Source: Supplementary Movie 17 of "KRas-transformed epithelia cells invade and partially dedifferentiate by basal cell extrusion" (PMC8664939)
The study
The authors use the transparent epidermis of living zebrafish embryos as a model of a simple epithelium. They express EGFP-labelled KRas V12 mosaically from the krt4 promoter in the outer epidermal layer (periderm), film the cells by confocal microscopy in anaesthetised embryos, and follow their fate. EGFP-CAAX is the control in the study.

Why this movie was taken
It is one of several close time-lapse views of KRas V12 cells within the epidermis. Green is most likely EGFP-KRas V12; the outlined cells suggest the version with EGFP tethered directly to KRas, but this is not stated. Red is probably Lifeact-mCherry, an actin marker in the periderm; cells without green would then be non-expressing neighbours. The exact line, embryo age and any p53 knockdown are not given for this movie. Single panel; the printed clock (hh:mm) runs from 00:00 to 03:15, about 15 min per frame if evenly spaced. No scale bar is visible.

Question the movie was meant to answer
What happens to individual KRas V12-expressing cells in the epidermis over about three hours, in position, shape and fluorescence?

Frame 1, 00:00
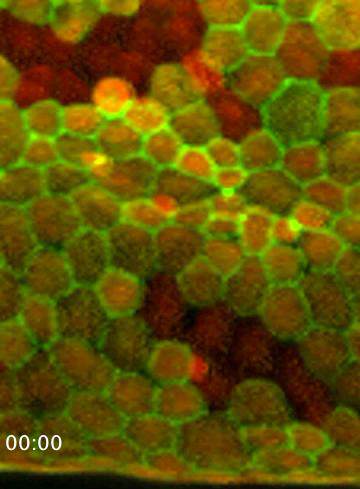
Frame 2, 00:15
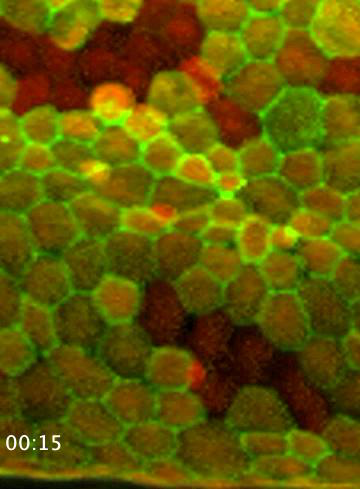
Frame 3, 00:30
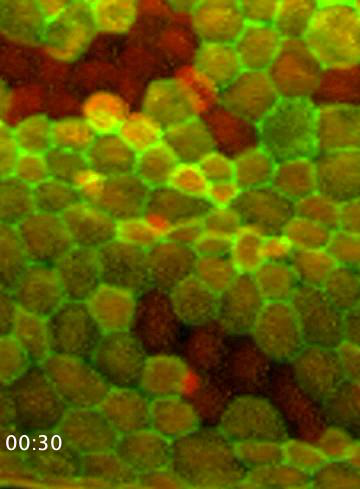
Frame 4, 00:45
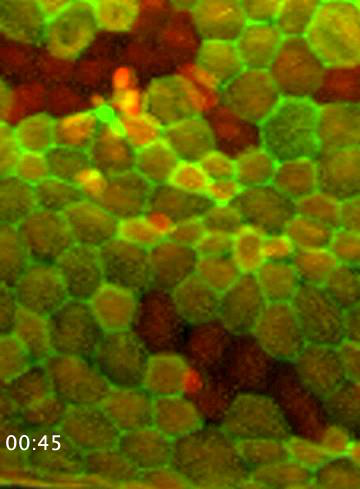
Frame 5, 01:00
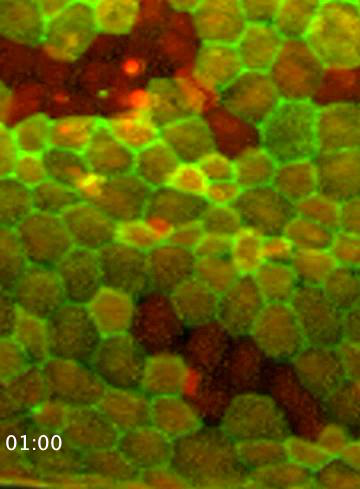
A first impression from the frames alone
The collapsing cell separates into EGFP-dense junctional knots and Lifeact-rich pieces. Seen: the cell is whole in frame 3. In frame 4 very dense EGFP lies at its old junction, while rounded Lifeact-rich pieces lie over the patch. By frame 5 the EGFP is one dense vertex. Known: apoptotic blebs normally keep plasma membrane, so a membrane-tethered EGFP would be expected on them, while basally extruding KRas V12 periderm cells are reported to pinch off apical membrane (PMC9618776). Inference: the unequal split could be apical membrane left at the closing junction while the cell body goes elsewhere, or neighbour membranes folding as they close over an apoptotic cell.

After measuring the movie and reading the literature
Invading skin cell leaves green membrane behind
In one filmed event, a rounded fish skin cell carrying a cancer gene breaks up within 15 minutes, leaving very bright green membrane at its old border while red-rich pieces move off, which the authors already describe as a cell pinching off its outer membrane as it invades.

This rests on one cell in one movie, with no depth, death marker or separate membrane label, so where the green membrane came from and which way the cell went are untested.

A rounded KRas V12 periderm cell at the edge of a non-expressing patch comes apart between 00:30 and 00:45. Dense green knots appear at its old junction and red-rich pieces lie over the patch. The main knot has almost no red, with a green/red ratio of about 20 and saturated green. It is the largest of 121 dense-green objects found across the movie, three times the area of any at another site. By frame 5 it is one vertex and by frame 8 an ordinary one. Drift and channel registration do not explain it.

The separation is less clean than the first reader wrote. In frame 4 only the upper piece is poorer in green than the cell's own cap; the middle and left pieces are not, although saturated red in the middle one makes its ratio unreliable. Pieces clearly poor in green appear in frames 5 and 6. The red is also not Lifeact: the authors describe NTR-mCherry as cytoplasmic. Membrane and cytoplasmic labels can part when membrane is gathered, which removes most of the surprise.

The best-supported reading, at about 50%, is the authors' own: basal extrusion with apical membrane pinched off at the closing junction. Their caption and text describe this movie that way. Fig. 4g, Movie 16 and the model in Supplementary Fig. 6 show the mechanism. Movie 18 repeats the loss of green, but its junction is too saturated to test the knot. The EGFP-CAAX movie contains no extrusion and is not a matched control.

Death with engulfed fragments is the main rival, at about 30%. Several pieces form, and one stays put from 01:00 to 03:15. Its green falls early, from 54 to 42 in 15 minutes, but from frame 6 on it fades no faster than an ordinary cell. Supplementary Fig. 2a and Movie 7 show what engulfment looks like. Folded neighbour membranes probably add to the knot, since a smaller dense knot appears elsewhere without visible break-up. The distant red object in frames 7-10 cannot be tied to this cell, because the jumps are 93-137 pixels.

The event is real and is what the movie was published to show. A related split is known for vSrc cells. What is added is a measurement and a caution about one example.

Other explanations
(1) The cell dies, fragments, and pieces are engulfed and lose EGFP in acid compartments while mCherry persists: about 30%; it can also be true of the parked piece alone. For: several rounded pieces; green falls over frames 4-6, after the split, with red steady; Movie 7 and Supplementary Fig. 2a show a dying cell's fragment engulfed within 15 min and losing green. Against: it does not by itself make a dense red-free knot; after frame 6 the piece fades no faster than an ordinary cell, so continuing quenching is not shown. Untested: no death marker. (2) The knots are neighbour membranes stacked or folded as they close: about 15% as the whole explanation of the knots, and probably a contributor. For: it sits where KRas V12 neighbours meet and becomes an ordinary vertex; another dense knot occurs without visible break-up. Against: it is three times the area of any knot elsewhere. (3) Apical extrusion with debris outside: about 4%, depth missing. (4) Display or saturation artefact: about 1%; it alters ratios, not the presence of the knot.

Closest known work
Nearest: PMC8664939 (source, opened), same movie, same event type, same interpretation; left over are only measurements on one cell. PMC6224566 (opened by passages): vSrc cells in the zebrafish EVL split into apical and basal parts; same kind of split, but there the apical part is larger and inherits the nucleus. PMC9618776 (opened by passages): same group, restates apical pinching and cites the source; not independent evidence. PMC5653239 (not opened, abstract only): delaminating neurons shed apical/ciliary membrane; different tissue.

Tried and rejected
Drift and misregistration as the cause: rejected for frames 3-5. My first claim that the parked piece fades faster than ordinary cells throughout: withdrawn; it holds only for the first 15-30 min, and other-cell boxes vary in both directions. My first claim that frame-4 pieces are generally EGFP-poor: narrowed; only the upper piece is below the cap. R>175 blob segmentation merged cell and neighbours; replaced by hand-placed discs, with cap and piece radii varied as a check. Linking the moving red object over frames 6-10: not established. Movie 18 as a quantitative repeat: rejected for saturation, compression blocks and a display jump after frame 1.

